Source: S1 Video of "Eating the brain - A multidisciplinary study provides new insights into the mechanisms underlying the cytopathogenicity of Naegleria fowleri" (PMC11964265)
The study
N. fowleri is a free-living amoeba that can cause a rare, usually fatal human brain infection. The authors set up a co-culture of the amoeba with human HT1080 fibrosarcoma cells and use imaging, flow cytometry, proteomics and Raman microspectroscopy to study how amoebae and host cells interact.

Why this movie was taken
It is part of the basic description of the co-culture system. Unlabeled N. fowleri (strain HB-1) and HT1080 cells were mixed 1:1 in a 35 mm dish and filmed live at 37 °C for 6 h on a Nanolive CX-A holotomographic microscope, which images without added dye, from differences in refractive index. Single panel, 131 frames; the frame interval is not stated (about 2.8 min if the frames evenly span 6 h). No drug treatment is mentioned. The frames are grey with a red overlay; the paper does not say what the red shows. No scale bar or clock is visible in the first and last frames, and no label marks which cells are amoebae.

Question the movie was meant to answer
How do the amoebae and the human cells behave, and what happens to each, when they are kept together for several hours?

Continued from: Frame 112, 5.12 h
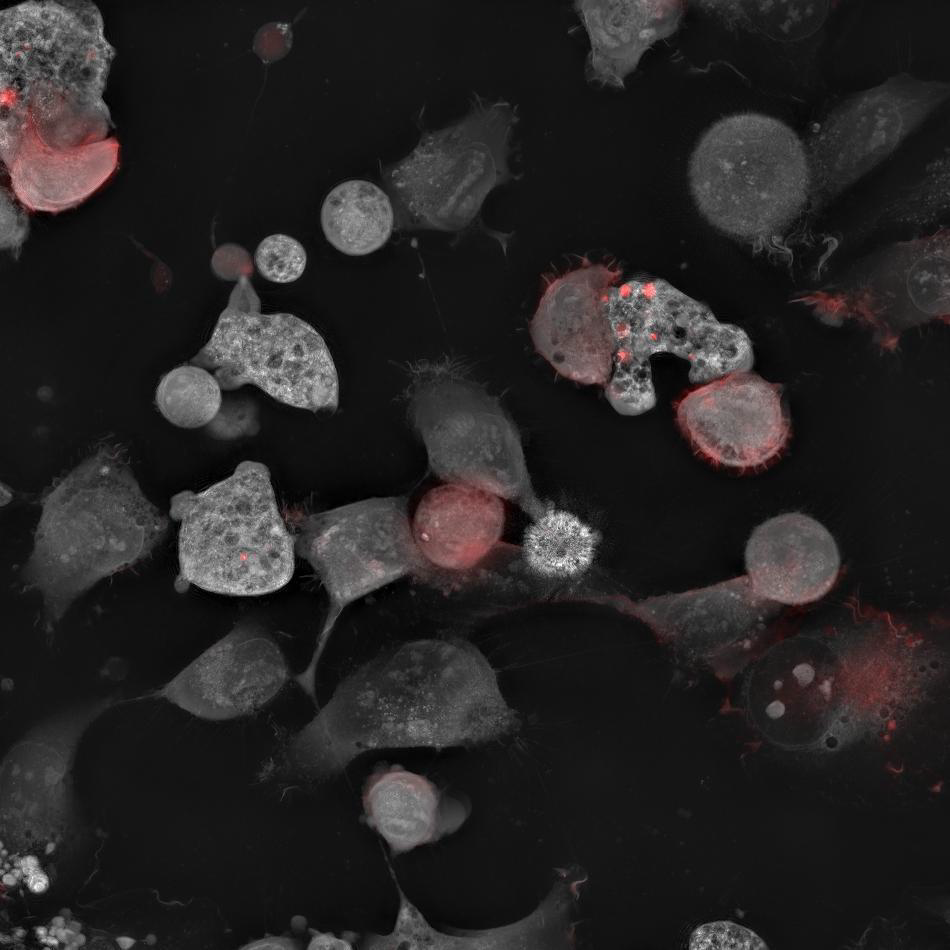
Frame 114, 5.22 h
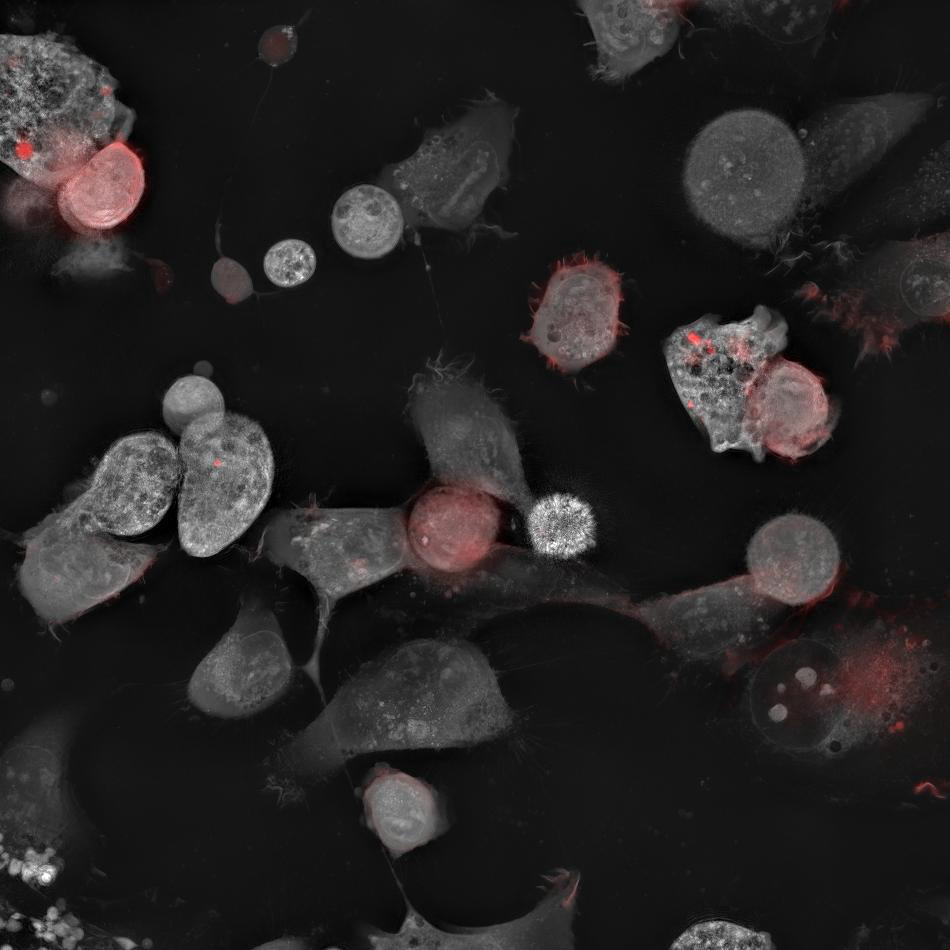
The *N. fowleri* trophozoites keep changing targets, and the HT1080 cells deform under traction without bursting. By 5.17 h the amoeba at the tethered fragment pulls away, and the fragment becomes oval with a new thin thread, probably membrane drawn out at the contact. That amoeba then pushes its front onto the flat host to the left. By 5.22 h this host has shortened and become denser, with one corner drawn up beneath the amoeba. Pulling or actomyosin contraction fits; no uptake is visible. A second trophozoite reaches the loose host sphere, which shifts again and stays outside it.

The spot-bearing trophozoite lets go of its earlier host, which stays compact and spiky, and overlaps the next, now smaller and displaced. Weakened adhesion is likely.

Below, a host's connecting strand is lost by 5.22 h and the cell retracts with no amoeba visibly on it, so ordinary tension also reshapes this sheet. The blebbing host resorbs its large bleb, so its cortex can still recover.

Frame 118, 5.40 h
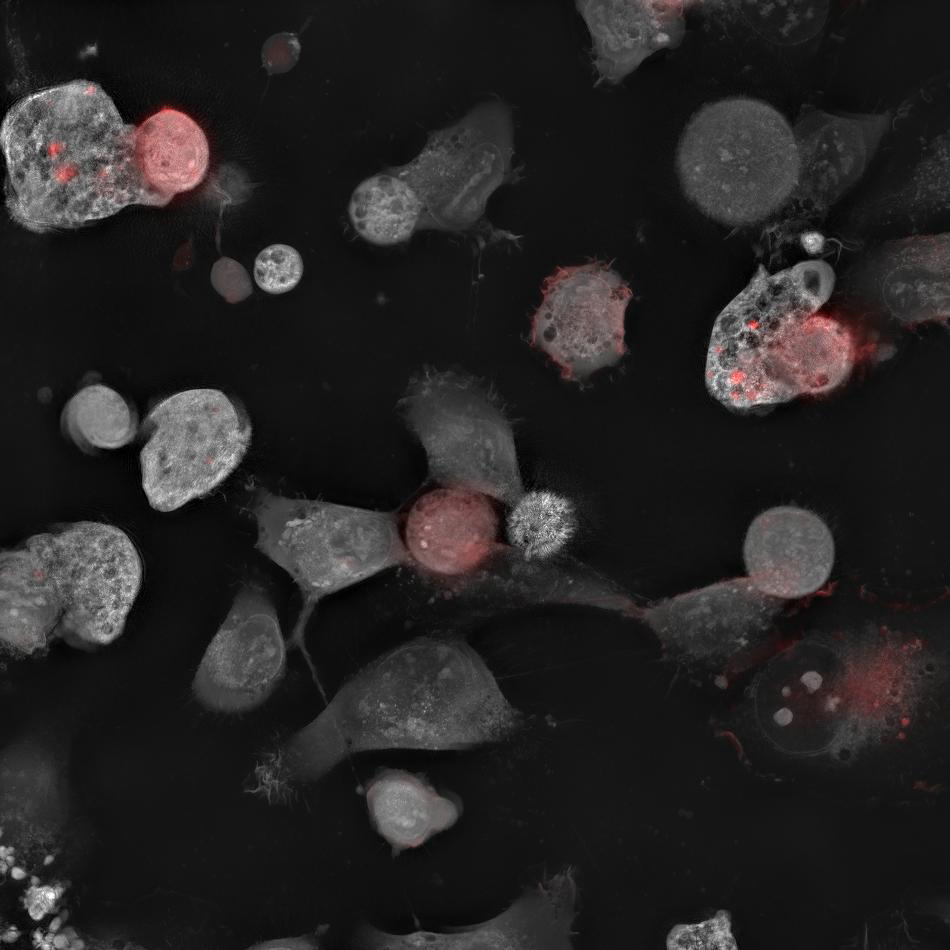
Two or three *N. fowleri* trophozoites are now probably towing HT1080 cells that have lost their grip on the dish, which strengthens the detachment reading. The spot-bearing trophozoite keeps one host, a sphere by 5.31 h, against it while that host changes sides repeatedly, above it at 5.31 h, below at 5.35 h and beside it at 5.40 h. Membrane adhesion to the amoeba would explain this. The host remains outside, so it has not been swallowed whole, though nibbling at the junction could be hidden.

The left host detaches quickly: it is oval by 5.26 h, a sphere by 5.31 h, then shifts around its amoeba as the pair moves away. At the upper left, another amoeba tapers into a broad contact with a rounded host. A second host there blurs and disappears from view, probably lifted or adrift.

The loose host sphere is displaced but not engulfed, even beside an amoeba's notch. A second sphere, rounded since contact at about 3.9 h, has filled with dark vacuoles. The lower host blebs again, so its recovery was temporary. Most central hosts stay attached and intact without amoeba contact, consistent with local damage.

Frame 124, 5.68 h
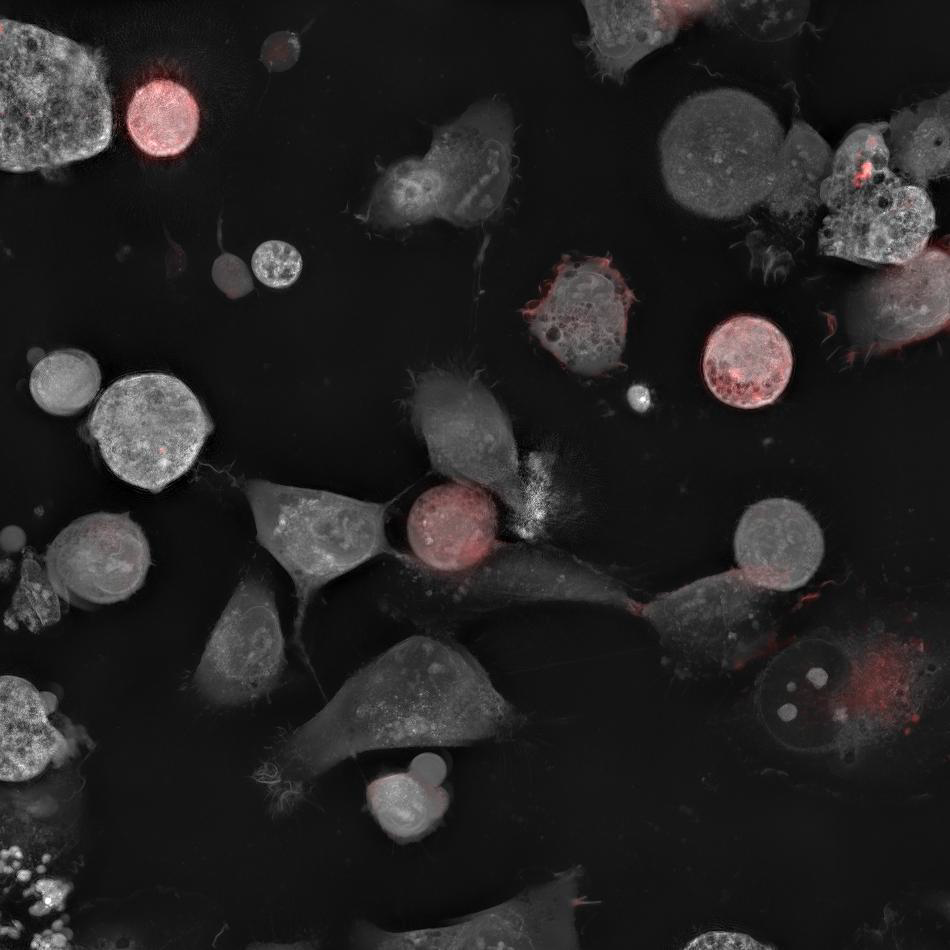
The *N. fowleri* trophozoites are letting go of the HT1080 cells they were towing, and those hosts survive as intact spheres. The spot-bearing amoeba releases its host by 5.49 h, the lower left amoeba parts from its own by about the same time, and the upper left one by 5.68 h. Adhesion is therefore temporary, and none of these hosts is swallowed. The spot-bearing amoeba's host keeps dark compartments, probably vacuoles, and does not respread, so it remains detached or stressed.

That amoeba moves straight to a flat host at the right margin, which rounds and throws out broad blebs by 5.45 h, within one frame of contact, and keeps them to 5.58 h. As the amoeba climbs off, the blebs disappear and the host smooths out, so the cortical injury is again reversible.

The clearest recovery is slower. The vacuolated HT1080 sphere that had been round since an amoeba's contact at about 3.9 h puts out thin fibres from 5.45 h and is flat-edged by 5.68 h, so detachment for some 1.5 h did not kill it.

The left amoeba rounds up against the loose host sphere without engulfing it. The dense round body that had sat still since the start bulges from 5.54 h and sends out lobes, so it is active or breaking up; its identity stays open. The lower host forms another round bleb, unruptured.

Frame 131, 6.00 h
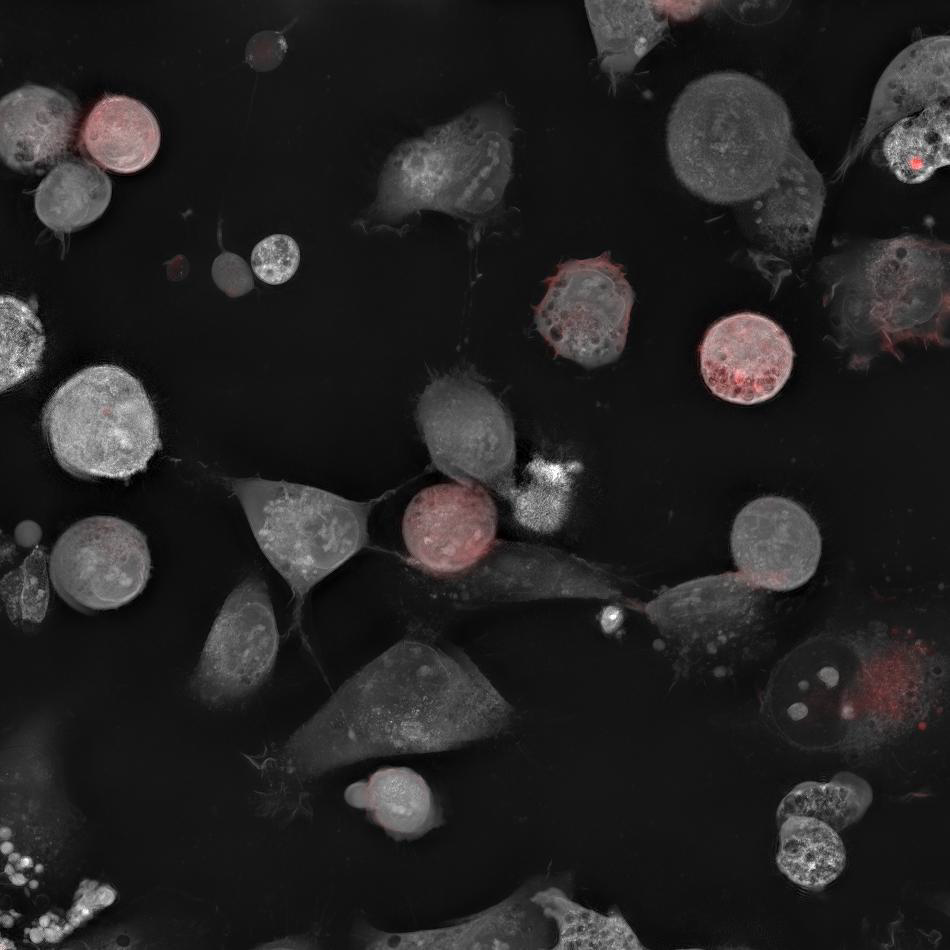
At the end of the 6 h, *N. fowleri* trophozoites are still crawling between brief contacts, and the HT1080 sheet is thinned into scattered flat cells and loose spheres over a dish roughly two-thirds bare, with no clear whole-cell engulfment. One amoeba squeezes between a host sphere and the rounded left amoeba at 5.91 h, then moves on, leaving both intact. The rounded amoeba has stopped making large lobes; pre-division rounding or stress could explain this, but no division is visible. The dense, long-stationary body keeps changing its lobes in place.

Some hosts recover. The right-margin host, free of the spot-bearing amoeba, flattens and regains a ruffled edge. At the upper left, the departing amoeba exposes two host spheres; one sharpens into view and bears thin fibres, perhaps a lifted cell settling back. Its earlier disappearance therefore need not have meant loss.

Other hosts stay compromised. The spot-bearing amoeba's former host remains spherical, and the lower host's blebs keep changing sides, suggesting repeated cortical failure and repair. Detachment outpaces visible killing here, though nibbling or delayed death cannot be excluded.

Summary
*N. fowleri* trophozoites crawl on actin-driven lobes, adhere briefly to HT1080 cells and pull, while the hosts hold on through adhesions and actomyosin tension. At 0 h the hosts formed a nearly confluent sheet. Probable amoebae crossed it by 0.6 h without visible damage; a first gap opened from about 1.0 h with no large amoeba seen in it, and a second around two amoebae from about 1.5 h. From 2.3 h, vacuole-rich amoebae foraged across it. Contact was repeatedly followed by host narrowing or retraction (2.26–2.31 and 2.68–2.72 h), stretched membrane (2.82–2.86 h) and probable tearing (3.78–3.92 h). Bare dish grew from about 40% of the field at 3.0 h to 60% by 4.15 h, then only to about two-thirds by 6 h. From 3.4 h, hosts increasingly rounded up. Amoebae towed some at 5.3–5.4 h, then released them as intact spheres by 5.68 h. Some hosts blebbed and recovered, and others respread. Contacts that looked like food-cups ended without a host being swallowed, but small pieces were probably taken up. By 6 h, scattered flat cells and spheres remained, with amoebae still crawling. Traction, weakened adhesion and host contraction probably thinned the sheet together, with nibbling a possible addition.

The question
The movie answers this partly. It shows behaviour well: amoebae move between hosts, touch them for minutes and leave (2.72, 3.60 and 4.98 h), while many hosts shrink, round or bleb, and others stay attached (compare 0 and 6.00 h). It shows no clear whole-cell engulfment or lysis. The best evidence for feeding is a free, overlay-positive bead that disappeared from the dish as an amoeba passed and then travelled with it (3.69–3.83 h). The movie cannot settle nibbling from living cells, secreted toxicity or delayed death, because species are unlabelled, cells enter and leave view, contacts overlap and there is no viability marker. The overlay is no such marker, since it fades across the sheet, including in hosts that stay attached. Without HT1080 cells imaged alone, amoebae cannot be held responsible for all the rounding. Whether amoebae multiplied is unclear; the bodies that parted at 4.62–4.66 h were at least as likely to be two overlapping amoebae.

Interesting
1. Host injury can be reversible. Blebs vanished after amoebae left at 4.62–4.66 h, 4.80–4.85 h and 5.45–5.68 h, and one host that rounded at about 3.9 h respread from 5.45 h. Cortical and membrane repair could explain this. I am fairly sure of the recovery, less of the cause. Calcium and membrane-integrity dyes, with myosin inhibition, would test it.

2. Hosts also contracted or rounded with no visible amoeba touching them: the large-nucleus cell went on rounding at 3.37–3.60 h after its amoeba had left and stayed round to the end, and another rounded by 4.89 h. Secreted proteases, earlier contact, mitosis or imaging stress could explain this; confidence in any one is low. Conditioned medium, protease inhibitors, a mitotic marker and HT1080-only movies would separate them.

3. Some amoebae carry discrete overlay-positive spots (2.72, 3.60, 4.98 and 6.00 h), among vacuoles that appeared to enlarge. At least part may be host-derived: besides the bead, a large host granule vanished at 1.48 h as amoebae with similar spots arrived. Other spots could be the amoebae's own lipid stores, and they do not mark one individual. Labelled host membrane, a lysosomal dye and Raman imaging of the same cell would distinguish these.

